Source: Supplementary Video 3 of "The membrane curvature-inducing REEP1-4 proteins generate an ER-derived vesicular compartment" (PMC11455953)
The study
The endoplasmic reticulum (ER) is a membrane network of tubules and sheets, shaped by proteins that bend membranes. The authors study where four such proteins, REEP1-4, are found in cultured human cells, which parts of the proteins determine this, and how they relate to the ER and to the membrane fusion protein atlastin.

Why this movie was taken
It is one of several live-cell movies following REEP1 and the ER together. Live U2OS cells stably express REEP1 tagged with mCherry (magenta) and are stained with DiOC6, a lipophilic dye used here to show ER membranes (green). There is a single merged panel from confocal fluorescence microscopy at 37 °C. The label gives 2 s intervals for 2 min; the file has only 46 frames, so the exact span covered is unsure. No clock is printed. A white circle in the first frame marks a place of interest; text at the top of that frame is a label. Scale bar 2 µm.

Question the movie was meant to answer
Where is the REEP1 signal relative to ER membranes, and how do the two behave over time, particularly near the circled site?

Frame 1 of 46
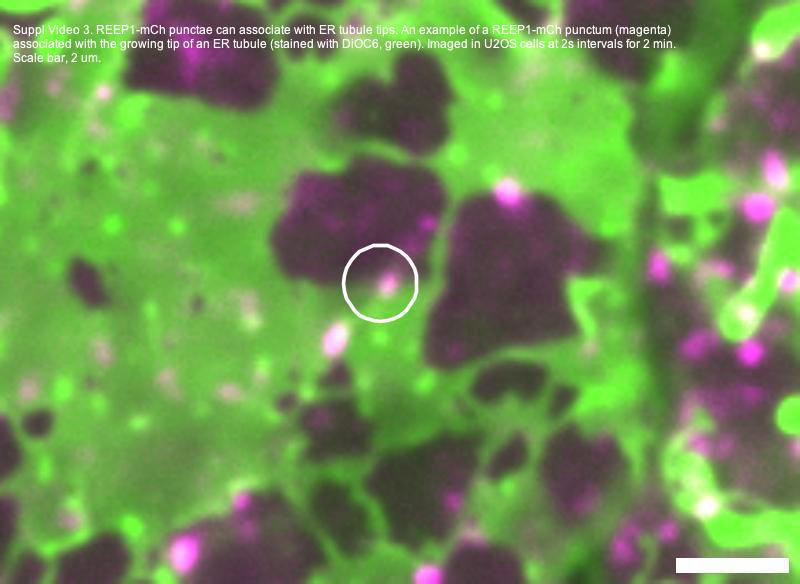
In the flattened part of a U2OS cell, the ER forms one continuous membrane system of sheets and tubules, stained here by DiOC6. A broad sheet-like expanse fills much of the field, interrupted by ER-free gaps and grading into thin tubules that join around polygonal openings. It could also be a tubule matrix too dense to resolve. The thick, round-ended, intensely stained rods at one side are probably mitochondria, which DiOC6 also labels. In other work, ER tubules grow by motor-driven sliding along microtubules or by attachment to growing microtubule ends, and atlastin fuses them into junctions. REEP proteins insert hairpins that favour highly curved membrane.

REEP1-mCherry does not trace this network evenly. It concentrates in discrete puncta: some overlap DiOC6 membrane, several sit at ER edges, and others lie in gaps with little detectable ER stain. They are near the resolution limit, so one frame cannot tell a vesicle from a protein cluster on a tubule, nor contact from chance overlap.

The circled punctum sits on the ER margin facing a gap. No tubule extends from it yet; the label says one will grow with REEP1 at its tip. The test is whether punctum and membrane advance together.

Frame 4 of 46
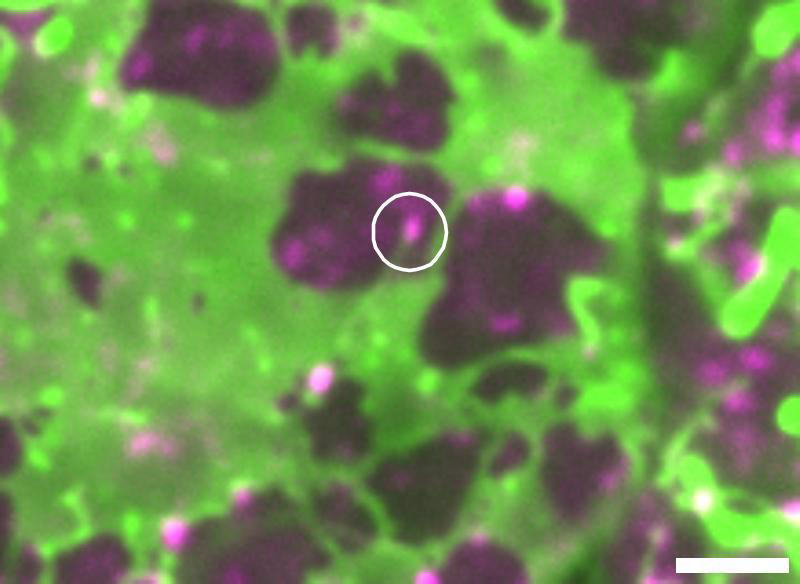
The ER is now extending a thin process into the gap, with the REEP1 punctum at or just ahead of its far end. The punctum leaves the margin and moves about 1 µm in three fairly similar steps. Faint DiOC6 signal trails behind it toward the ER edge, clearest by the latest frame. At the stated 2 s interval this is roughly 0.2 µm/s, near the speeds reported elsewhere for ER tips attached to growing microtubule ends, though slow motor-driven sliding also fits; no microtubules are labelled here. Moving together favours a physical link over chance overlap, but does not show that REEP1 drives extension. It could sit on the curved tip membrane or on a vesicle tethered to it, and a lag between channels could create the slight lead.

Other REEP1 puncta behave differently: one stays almost fixed on the neighbouring gap's margin, another crosses the sheet to an edge, and many in gaps rearrange between frames, so tip association is not general.

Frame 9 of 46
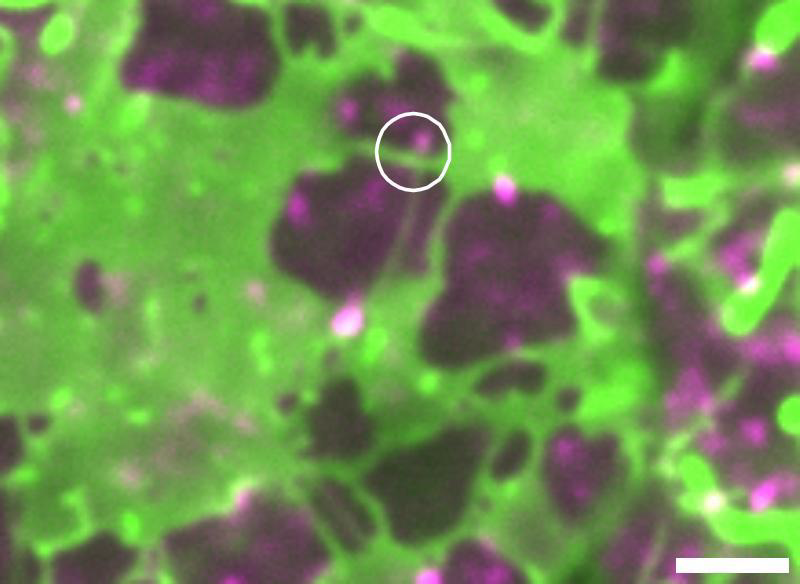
The growing ER process has now reached the next membrane, and a thin DiOC6-positive tubule spans the gap from its original margin to the ER strand on the far side. The REEP1 punctum stays at its leading end, advances quickly at first, slows near the strand, then appears just beyond it in the neighbouring gap. This strengthens the tip association. Contact with the strand looks likely, but a stable junction made by atlastin-mediated fusion is not shown: the tubule could pass over or under it. No clear membrane yet trails the punctum past the strand, so tip and punctum may also have separated.

REEP1 also appears to travel the opposite way. A second, brighter punctum lies against the new shaft just behind the tip for one frame, is next smeared along the shaft, and then sits on the sheet at the tubule's base, about 1.2 µm back within one interval. It is probably one carrier running along the tubule or a shared microtubule at about 0.6 µm/s, although separate puncta are possible at this sampling. It meets a punctum already on the sheet, and the pair moves to that margin.

Near the base the ER margin recedes and the bridge between the two gaps narrows to a strand, so sheet and tubule are remodelled together. Elsewhere, a long tubule extends and then shortens or leaves focus without a consistently tracked REEP1 tip, so tip-bound REEP1 may not be required.

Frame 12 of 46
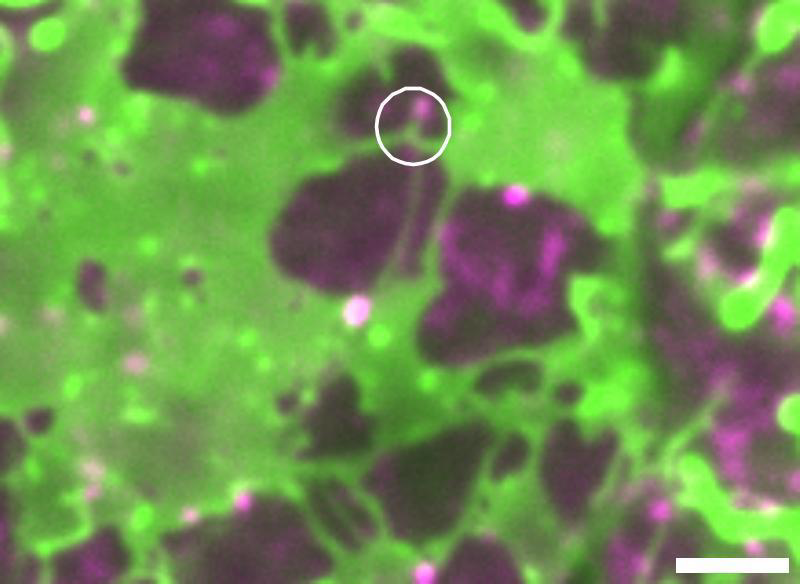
The growing ER tip keeps pulling beyond the strand it reached. DiOC6 membrane now follows the REEP1 punctum into the next gap: as the punctum advances about another 0.6 µm, slowing by the end, the once nearly straight strand is drawn into a small peak pointing at it. This makes the tip-punctum separation I raised earlier less likely. A strand that bends in the direction of travel suggests it is mechanically coupled to the tubule, so a simple crossing above or below is now less likely. The new three-way shape could be a fused junction, probably made by atlastin, or a tethered contact dragged along by the tip; resolution cannot separate these. The slowing may reflect membrane tension in the strand or weakening pull.

The merged REEP1 puncta stay near the tubule's base and another stays on the neighbouring gap's margin, while a tubule near the mitochondria persists without a constant REEP1 tip. REEP1 thus marks several ER edge sites, not only moving tips.

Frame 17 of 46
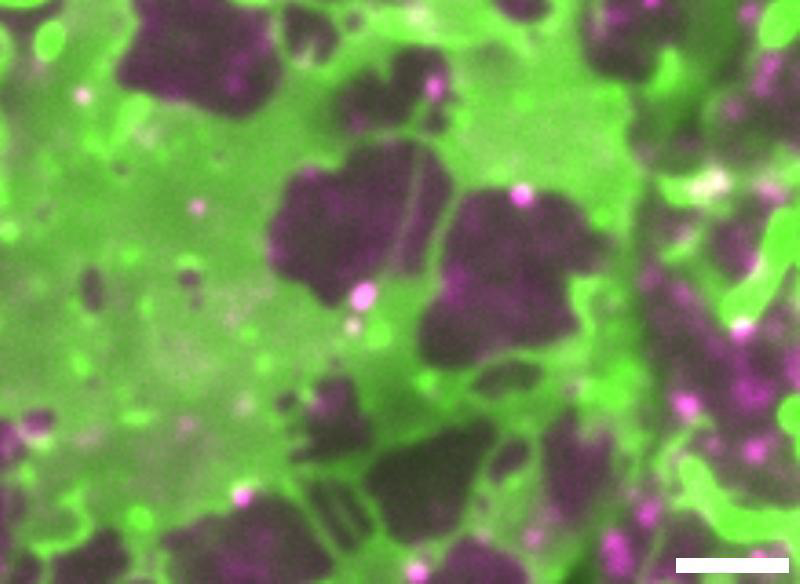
The ER tip finishes its advance and parks. The REEP1 punctum moves about 0.35 µm in the first two intervals, roughly half its initial speed, then shifts less than 0.1 µm over the next three at the far side of the second gap. DiOC6 membrane still links it to the strand, and this branch now helps enclose a small opening beside the sheet. The long tubule behind stays in place across the first gap, so the three-way shape has held without snapping back. That fits a fused junction, probably through atlastin, though a lasting tether could look the same. Stopping beside the far ER margin suggests capture there, but balance between pull and membrane tension would also fit.

At the tubule's base, the "merged" REEP1 puncta elongate and then separate into a large and a small spot, so they had probably clustered rather than fused. Another REEP1 punctum remains at the neighbouring gap's margin. Near the mitochondria, the other tubule shortens and its end bends, perhaps losing its microtubule anchorage or tilting out of focus; REEP1 puncta pass nearby without stably occupying its tip.

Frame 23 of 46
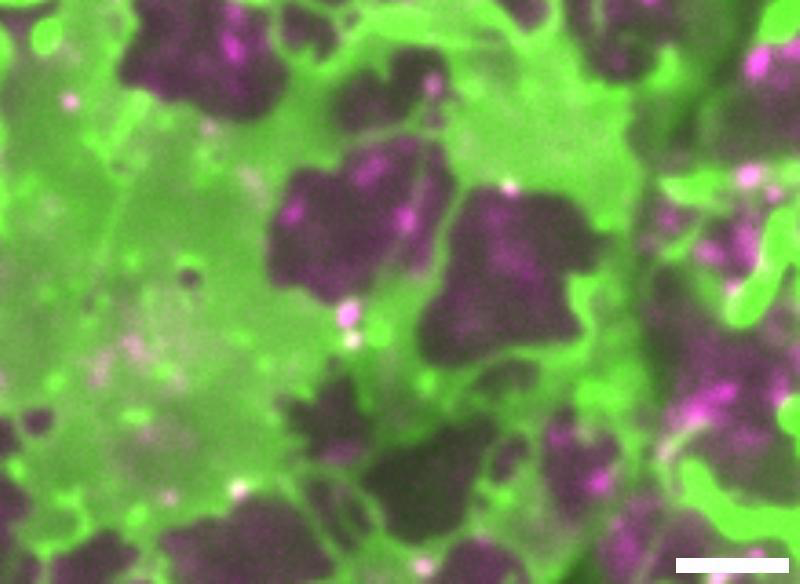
The tip stays stopped, and the ER is now holding the new tubule as part of the network. The leading REEP1 punctum stays within about 0.1 µm of its earlier position at the far side of the second gap, while the thin tubule still spans the first. A stalled tip that does not retract suggests anchoring, by fusion or tethering, rather than a pull merely balanced by tension. REEP1 therefore remains at the tip after growth ends.

Near the base, the large REEP1 punctum moves toward its small partner, overlaps it, and then they resolve again, supporting reversible clustering. The punctum on the neighbouring gap's margin slides slightly and dims, perhaps dispersing or leaving focus. By the end another punctum overlies the tubule's shaft, possibly only in passing.

The sheet keeps remodelling in both directions. Within it, an opening that had been narrowing since the start closes to below detection, while a straight DiOC6-positive strand appears in line with it, so membrane fills one fenestration. Below the tubule's base, strands separating small openings from a gap disappear, leaving a jagged edge. Near the mitochondria, an elongated REEP1 signal meets the other tubule's end only in the latest frame, too briefly to establish attachment.

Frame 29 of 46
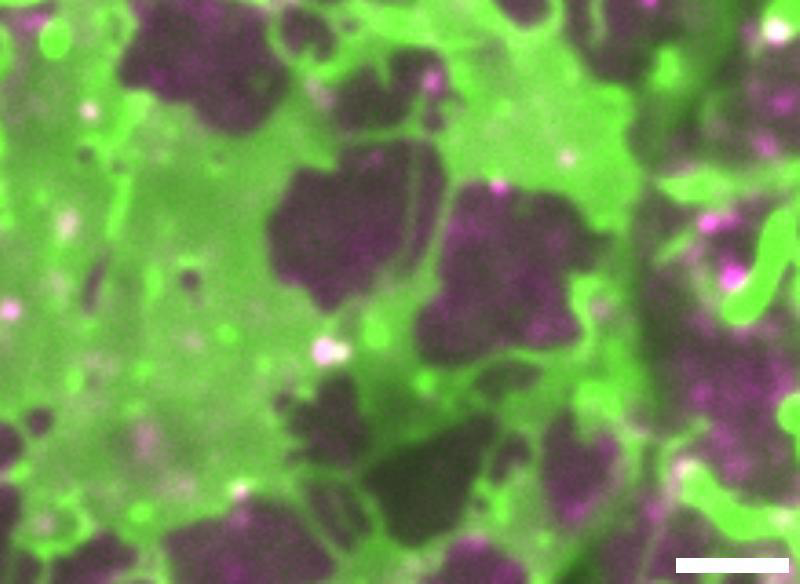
The new tubule is now behaving as a stable ER connection. It still spans the first gap, and its REEP1 tip punctum stays at the far side of the second, still joined to the far strand by a DiOC6-positive branch, so REEP1 is retained well after growth stops. The punctum on the shaft is gone within two frames, so it was probably passing by.

At the tubule's base, the small REEP1 punctum holds nearly still while the larger one moves about 0.5 µm to the gap's edge, pauses, then returns and passes it, ending beside it on the other side. Repeated meeting without lasting union fits separate mobile carriers or clusters, perhaps briefly tethered. At the neighbouring gap's margin a second punctum joins the resident one for a single frame; the resident stays dim afterwards, so its earlier loss of signal was not just a brief flicker.

Within the broad sheet, the fenestration that had just closed reopens at the same site, now as a slit in line with the straight DiOC6-positive strand, which strengthens. No REEP1 punctum is fixed at its edge. Reopening in place suggests a persistent weak point, perhaps set by an underlying microtubule. Near the mitochondria, the other tubule keeps its shape after its REEP1 contact is lost, supporting chance or transient contact there.

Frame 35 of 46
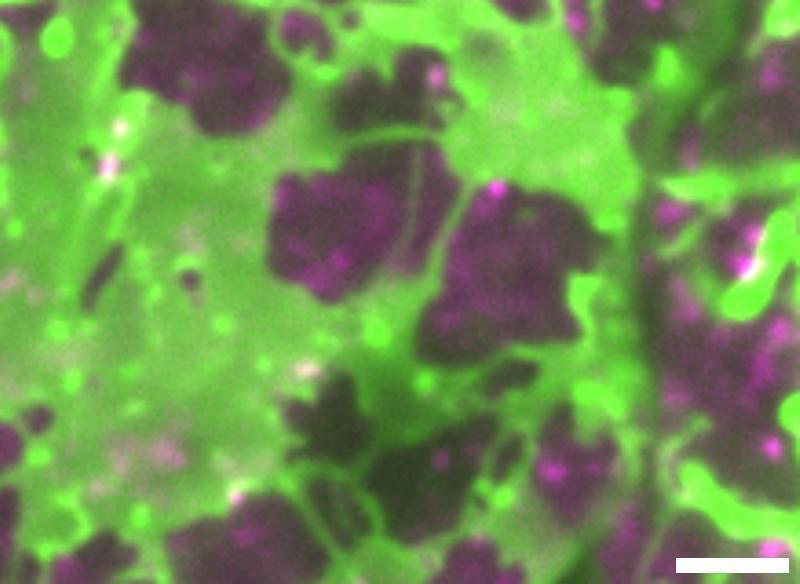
The ER now loses the branch that joined the far strand to the REEP1 tip punctum. The branch is clear at the start of this interval, is gone by about 64 s with a bright DiOC6 knob left on the strand, and the knob then flattens until the strand is smooth. Recoil and absorption into the strand fits a break near the punctum or a failed tip anchorage better than defocus, because the strand and punctum stay sharp. The punctum, with a small DiOC6-positive patch, stays at the far margin instead of following the branch, so REEP1 is held there independently of the tubule that carried it. The tubule itself still bridges the first gap.

On the broad sheet, another REEP1 punctum travels steadily for about 1.2 µm beside a straight DiOC6-positive strand, roughly 0.1 µm/s, and a second joins the same direction late. The nearby slit widens and lengthens too. A shared microtubule track is a plausible guess; no new tubule follows the puncta.

The bridge between the two gaps swings away from the tubule by about 0.3 µm at its upper end. At the base, only one, dimmer REEP1 spot of the pair remains, at the gap's edge, which fits departure or defocus of the other. The neighbouring margin punctum persists. Near the mitochondria, REEP1 contacts with tubule ends remain brief.

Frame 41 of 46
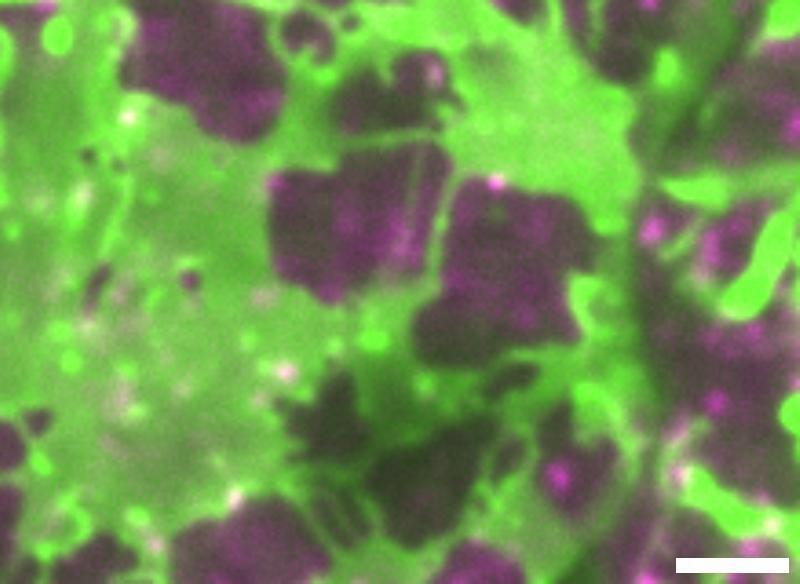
The new tubule is holding, while the bridge between the two gaps swings back toward it. The upper end of this strand first moves slightly farther out, then returns by about 0.4 µm to the spacing it had before its outward swing, leaving it nearly parallel to the tubule. Junctions slide under membrane tension in mammalian ER networks (PMC11494354), and that probably drives this reversible motion; the pull itself is not reported here. The margin REEP1 punctum does not move with that attachment.

The tip REEP1 punctum stays in place at the far side of the second gap, with its small DiOC6-positive patch, and no branch re-forms between it and the smooth strand. Loss of the branch is therefore lasting, and REEP1 seems held by the far membrane or tethered beside it.

On the sheet, the slit first widens, then shortens and narrows but stays open, so this fenestration fluctuates in size. A REEP1 punctum touches its edge briefly only after it has begun to shrink, so it probably did not start the narrowing. The earlier directional REEP1 run reverses by about 0.6 µm rather than continuing. The base punctum shifts about 0.35 µm, then parks. Near the mitochondria, REEP1 signals recur at tubule ends, but too intermittently to show stable binding.

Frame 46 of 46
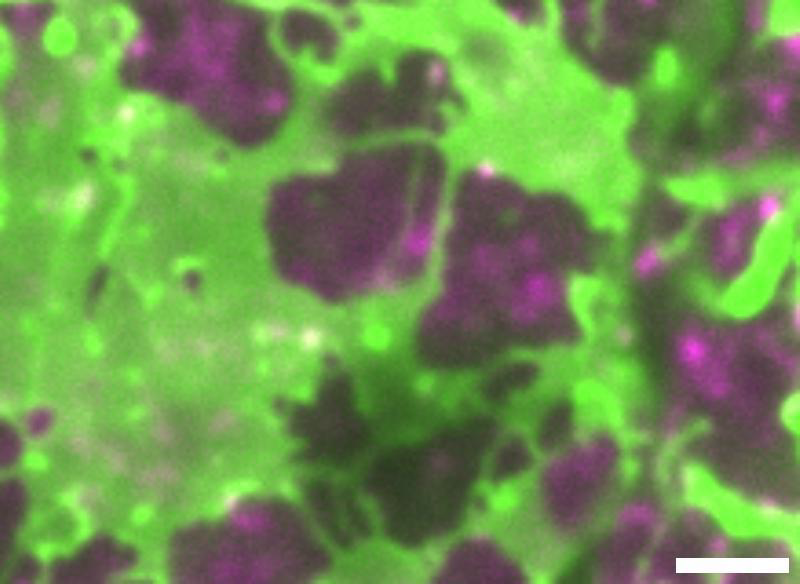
The ER ends with its new tubule still intact across the first gap and its tip REEP1 punctum almost stationary at the far side of the second. No branch has returned between the punctum and the strand, so REEP1 outlasts both growth and the membrane link that brought it there. Whether it is now a vesicle tethered at the far margin or a cluster in its membrane is unresolved.

The neighbouring gap's margin signal brightens for one frame, then falls to a dim spot that shifts slightly along the edge. As it falls, another REEP1 spot appears in the gap about 0.9 µm away. A carrier may have docked and left, or part of the resident cluster may have departed; chance arrival is also possible. The slit in the sheet narrows further but is still open at the end.

Beside the mitochondrion's flank, REEP1 meets the tip of a second short tubule early, leaves or disperses, and a spot is there again at the end while that tubule hardly changes. Repeated tip contact hints at an affinity for this site, but continuous REEP1 is not needed to maintain it. The hooked tubule followed earlier has REEP1 on it early but none at its tip at the end.

Overall, the circled event shows coordinated movement of REEP1 with a growing ER tip, while other puncta visit edges and tips transiently. Whether they are vesicles or clusters, and whether REEP1 drives growth, remains open.

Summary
The ER is a continuous membrane network that keeps converting between sheets and tubules. New tubules are pulled out and joined, branches are lost, and openings in sheets come and go. Taking the stated 2 s interval (the true span is uncertain), a REEP1 punctum begins on the ER margin at 0 s and leaves it with a thin membrane process behind it, at roughly 0.2 µm/s. While this tubule grows, a second REEP1 punctum appears to run back along it to the base. By about 16 s (frame 9) the tubule spans the first gap and the punctum lies just past the far strand. At about 22 s the strand is drawn into a peak toward the punctum, suggesting mechanical coupling. The tip stops at the far side of the second gap by about 26 s (frame 14). The branch between strand and punctum holds until about 62 s, is gone at about 64 s (frame 33) and is absorbed into the strand by 68 s. The tubule across the first gap persists to about 90 s, and the punctum stays almost fixed where the branch had carried it. Growth probably uses microtubules, and the three-way connection probably reflects atlastin-mediated fusion, but neither was labelled. Meanwhile other REEP1 puncta cluster, separate, or linger at ER edges.

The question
The movie answers this partly. REEP1 is punctate rather than spread evenly along the ER: puncta lie on ER membrane, at its margins, or in gaps with little detectable DiOC6. At the circled site, REEP1 and the ER tip advance together in frames 1–14, clearly enough to favour a physical link over chance overlap. REEP1 stays at the tip after growth stops (frames 14–32), and remains at the far margin, with a small DiOC6-positive patch, after the branch is lost (frames 33–46). Its link to that branch was therefore separable. Other tubules change or persist without a constant REEP1 tip, so the association is not general. One event cannot show that REEP1 drives growth, and resolution cannot separate a tethered vesicle from a cluster in membrane.

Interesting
1. An opening in the sheet narrows from about 0.5 µm² to below detection at frame 23, reopens at the same site by frame 25 as a slit in line with a newly formed strand, peaks near frame 36 and is smaller but open at frame 46. The site may be predisposed to fenestration, perhaps by a nearby microtubule. In other cells, reticulons sit at hole edges and are needed for holes in ER sheets (PMC6314542); here no REEP1 punctum is fixed at the edge. Closure and reopening are clear, the cause is not. A luminal ER marker, labelled microtubules and super-resolution would test this.

2. The tip REEP1 punctum does not retract with its branch (frames 33–35). It may be a vesicle that the tip delivered to another ER edge, or a cluster that fused into the far membrane. That it stays behind is clear; the handover is a guess. A REEP1 punctum also remains at the neighbouring gap's margin throughout, joined briefly by extra signal at frames 25 and 42, so ER edges may be docking sites. Photoactivation, faster volumetric tracking and correlative electron microscopy would test it.

3. The bridge beside the new tubule swings away from it by about 0.4 µm (frames 31–36) and back by frame 38. The outward swing overlaps the loss of the branch, so a change in membrane tension could link them, but one coincidence cannot show it. The excursion is clear, its cause is not. Repeated events, with microtubule or atlastin perturbation, would help.

